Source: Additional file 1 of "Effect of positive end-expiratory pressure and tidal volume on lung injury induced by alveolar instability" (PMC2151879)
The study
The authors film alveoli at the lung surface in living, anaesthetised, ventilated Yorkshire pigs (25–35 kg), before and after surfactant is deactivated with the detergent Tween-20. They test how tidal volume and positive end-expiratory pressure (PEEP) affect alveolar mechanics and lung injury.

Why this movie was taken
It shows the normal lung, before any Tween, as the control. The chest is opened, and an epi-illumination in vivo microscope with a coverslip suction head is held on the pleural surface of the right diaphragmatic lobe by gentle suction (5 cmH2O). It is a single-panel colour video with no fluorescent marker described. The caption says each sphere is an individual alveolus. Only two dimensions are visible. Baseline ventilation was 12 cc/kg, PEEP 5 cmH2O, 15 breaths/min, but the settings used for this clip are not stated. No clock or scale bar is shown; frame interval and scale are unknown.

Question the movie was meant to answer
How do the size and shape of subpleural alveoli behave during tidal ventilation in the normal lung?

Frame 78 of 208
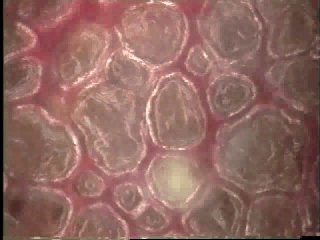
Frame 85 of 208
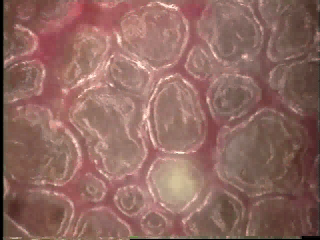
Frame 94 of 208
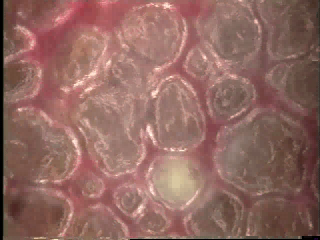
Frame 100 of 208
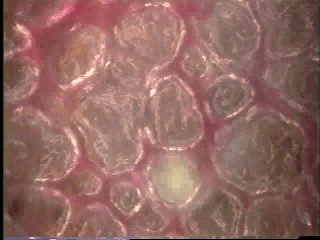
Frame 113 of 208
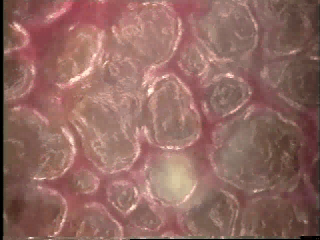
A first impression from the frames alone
One alveolus appears to narrow during probable inspiration while its neighbours broaden. Seen: at rest (12, 60, 113) the inner outline of this alveolus is fairly broad and oval, with a rounded small loop at its lower end. In the sharp-rimmed phase (30-33, 83-89, 137-142, 196) its left side runs diagonally inward, the loop becomes narrow and pointed, and the interior looks greyer. The outline broadens again by 42-46, 95-100 and 154. Meanwhile the round alveolus beside the central one and small neighbours spread. The notes record only that its left border gets clearer in expiration. Inference: neighbours sharing its septa may squeeze it as they fill, it may fill out of phase through a different duct, or its pleural face may tilt off the coverslip. An out-of-phase airspace in surfactant-replete lung would mean the mean size change hides opposing motions.

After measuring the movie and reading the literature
One air sac's inner outline narrows each breath
In all four breaths filmed, the bright line inside one tinted air sac of a normal pig lung swings inward at mid-height, but the sac's left wall is never clearly seen, so the movie cannot tell shifting reflections and tilt from a sac being squeezed by its neighbours.

Missing first: no depth image or airway pressure exists, so volume and cause cannot be tested, and the deciding outer-width test came out split.

The movie shows normal pig alveoli under a suction coverslip over four breaths. Each has a long rest with incomplete rims and a shorter sharp-rimmed phase. In the Tween movie, sharp rims coincide with large alveoli, so I infer that this phase is inspiration.

In 4 of 4 breaths one amber sac changes from a broad oval with a rounded loop to a form with a diagonal left line and pointed loop. Followed within the sharp phase, its mid-level inner outline narrows from 17.5 to 15.0 px in 4 of 4; the lower loop narrows slightly in 4 of 4; the upper third does not. Reopening on deflation is seen in 4 of 4 but is near measurement error in two cycles. Part of the larger change seen between stills is a swap of reflections at frames 77-80.

Whether the sac itself narrows is open. Its left wall has no visible rim. A self-normalised colour edge gives outer width 38.0 to 37.4 px, down in only 2 of 4 cycles. Fixed colour thresholds give narrowing of about 4-9% in 15 of 16 measurements. Redness changes between phases and may bias the latter; the soft edge limits the former. Optical flow over the whole sac gives small in-phase gain in 4 of 4 inflations (+0.5 to +3.0%), and recovers an imposed uniform shrink, but was not tested on one-sided narrowing.

Neighbours do not all broaden: 9 of 11 gain, small ones most, while 2 of 11 show small losses within the method's error at rest. In the central neighbour, inner ring and outer wall move independently, and width and height change in opposite directions. The left neighbour's wall moves about 3 px toward the amber sac.

My leading reading is a moving inner reflection with tilt and displacement (about 45%; 55% for optical causes together). Squeezing into a narrower, longer shape is a close rival (35%). Out-of-phase filling is least supported (8%), because area flow is in phase.

The paper does not mention this sac in the text read or in any of its four figures. Paradoxical motion is already named, citing injured lungs, in a review that also warns about suction windows. What remains is one poorly bounded sac: a lead for depth-resolved imaging, not a new case.

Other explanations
1. Squeeze with shape change, about 35%: spreading neighbours push the left septum so the sac becomes narrower and slightly longer. For: fixed-threshold outer narrowing in 15 of 16; the left neighbour's right wall advances about 3 px in 4 of 4 cycles; the lower-left end moves out about 2-3 px. Against: normalised outer width flat; upper third not narrowed; flow area slightly positive in 4 of 4. Untested: depth, wall identity.

2. Out-of-phase filling (pendelluft, paradoxical), about 8%. For: smooth, reversible, 4 of 4 cycles. Against: flow area is in phase in 4 of 4; only one section seen; no pressure or volume.

3. Pure focus or plane shift through a tapering sac, about 10%. For: field-wide rim switch. Against: lines keep moving smoothly after the switch.

4. Video artefact, about 2%. Periodic with breathing, no long repeated-frame run; frame differences rise about every 8 frames, probably coding, and do not explain it.

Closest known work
Nearest: PMC7145899 (opened passages), intravital lung microscopy review. Same: names 'paradoxical' alveolar motion and cites inverse ventilation and pendelluft; warns that suction windows prevent adequate assessment of alveolar dynamics. Differs: the cases it cites are in injured lungs. What is left as new: at most one possible example in a normal pig lung, with outer shrinkage not established.

PMC4348649 (opened passages): normal mouse X-ray imaging, individual alveoli inflate from zero to about 25%. Same: heterogeneity in normal lung. Differs: no shrinking alveoli in the passages read.

PMC3966245 (opened passages): rabbit pleural window, mechanical interdependence and focal-plane error discussed. Differs: static pressure steps.

PMC2206429 (opened passages): same group; 70 micrometre depth of field and 2D limit. Differs: no inner-contour analysis.

PMC7105828 (opened passages): review; stress between healthy and edematous alveoli. Differs: liquid-filled alveoli.

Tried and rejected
My first conclusion, that outer width is unchanged, rested on one half-edge definition. The added fixed-threshold test went against it, so that claim is withdrawn as a finding and the probability lowered. Automatic rim picking failed where rims double (upper level). A first ridge tracker hit an index error and was replaced by tracing back from clear peak lines. A literal comparison of the rest loop with the inspiratory loop was rejected because lines swap. Searches for optical artefact papers found no openly readable direct test. Not possible here: depth imaging or airway pressure gating.

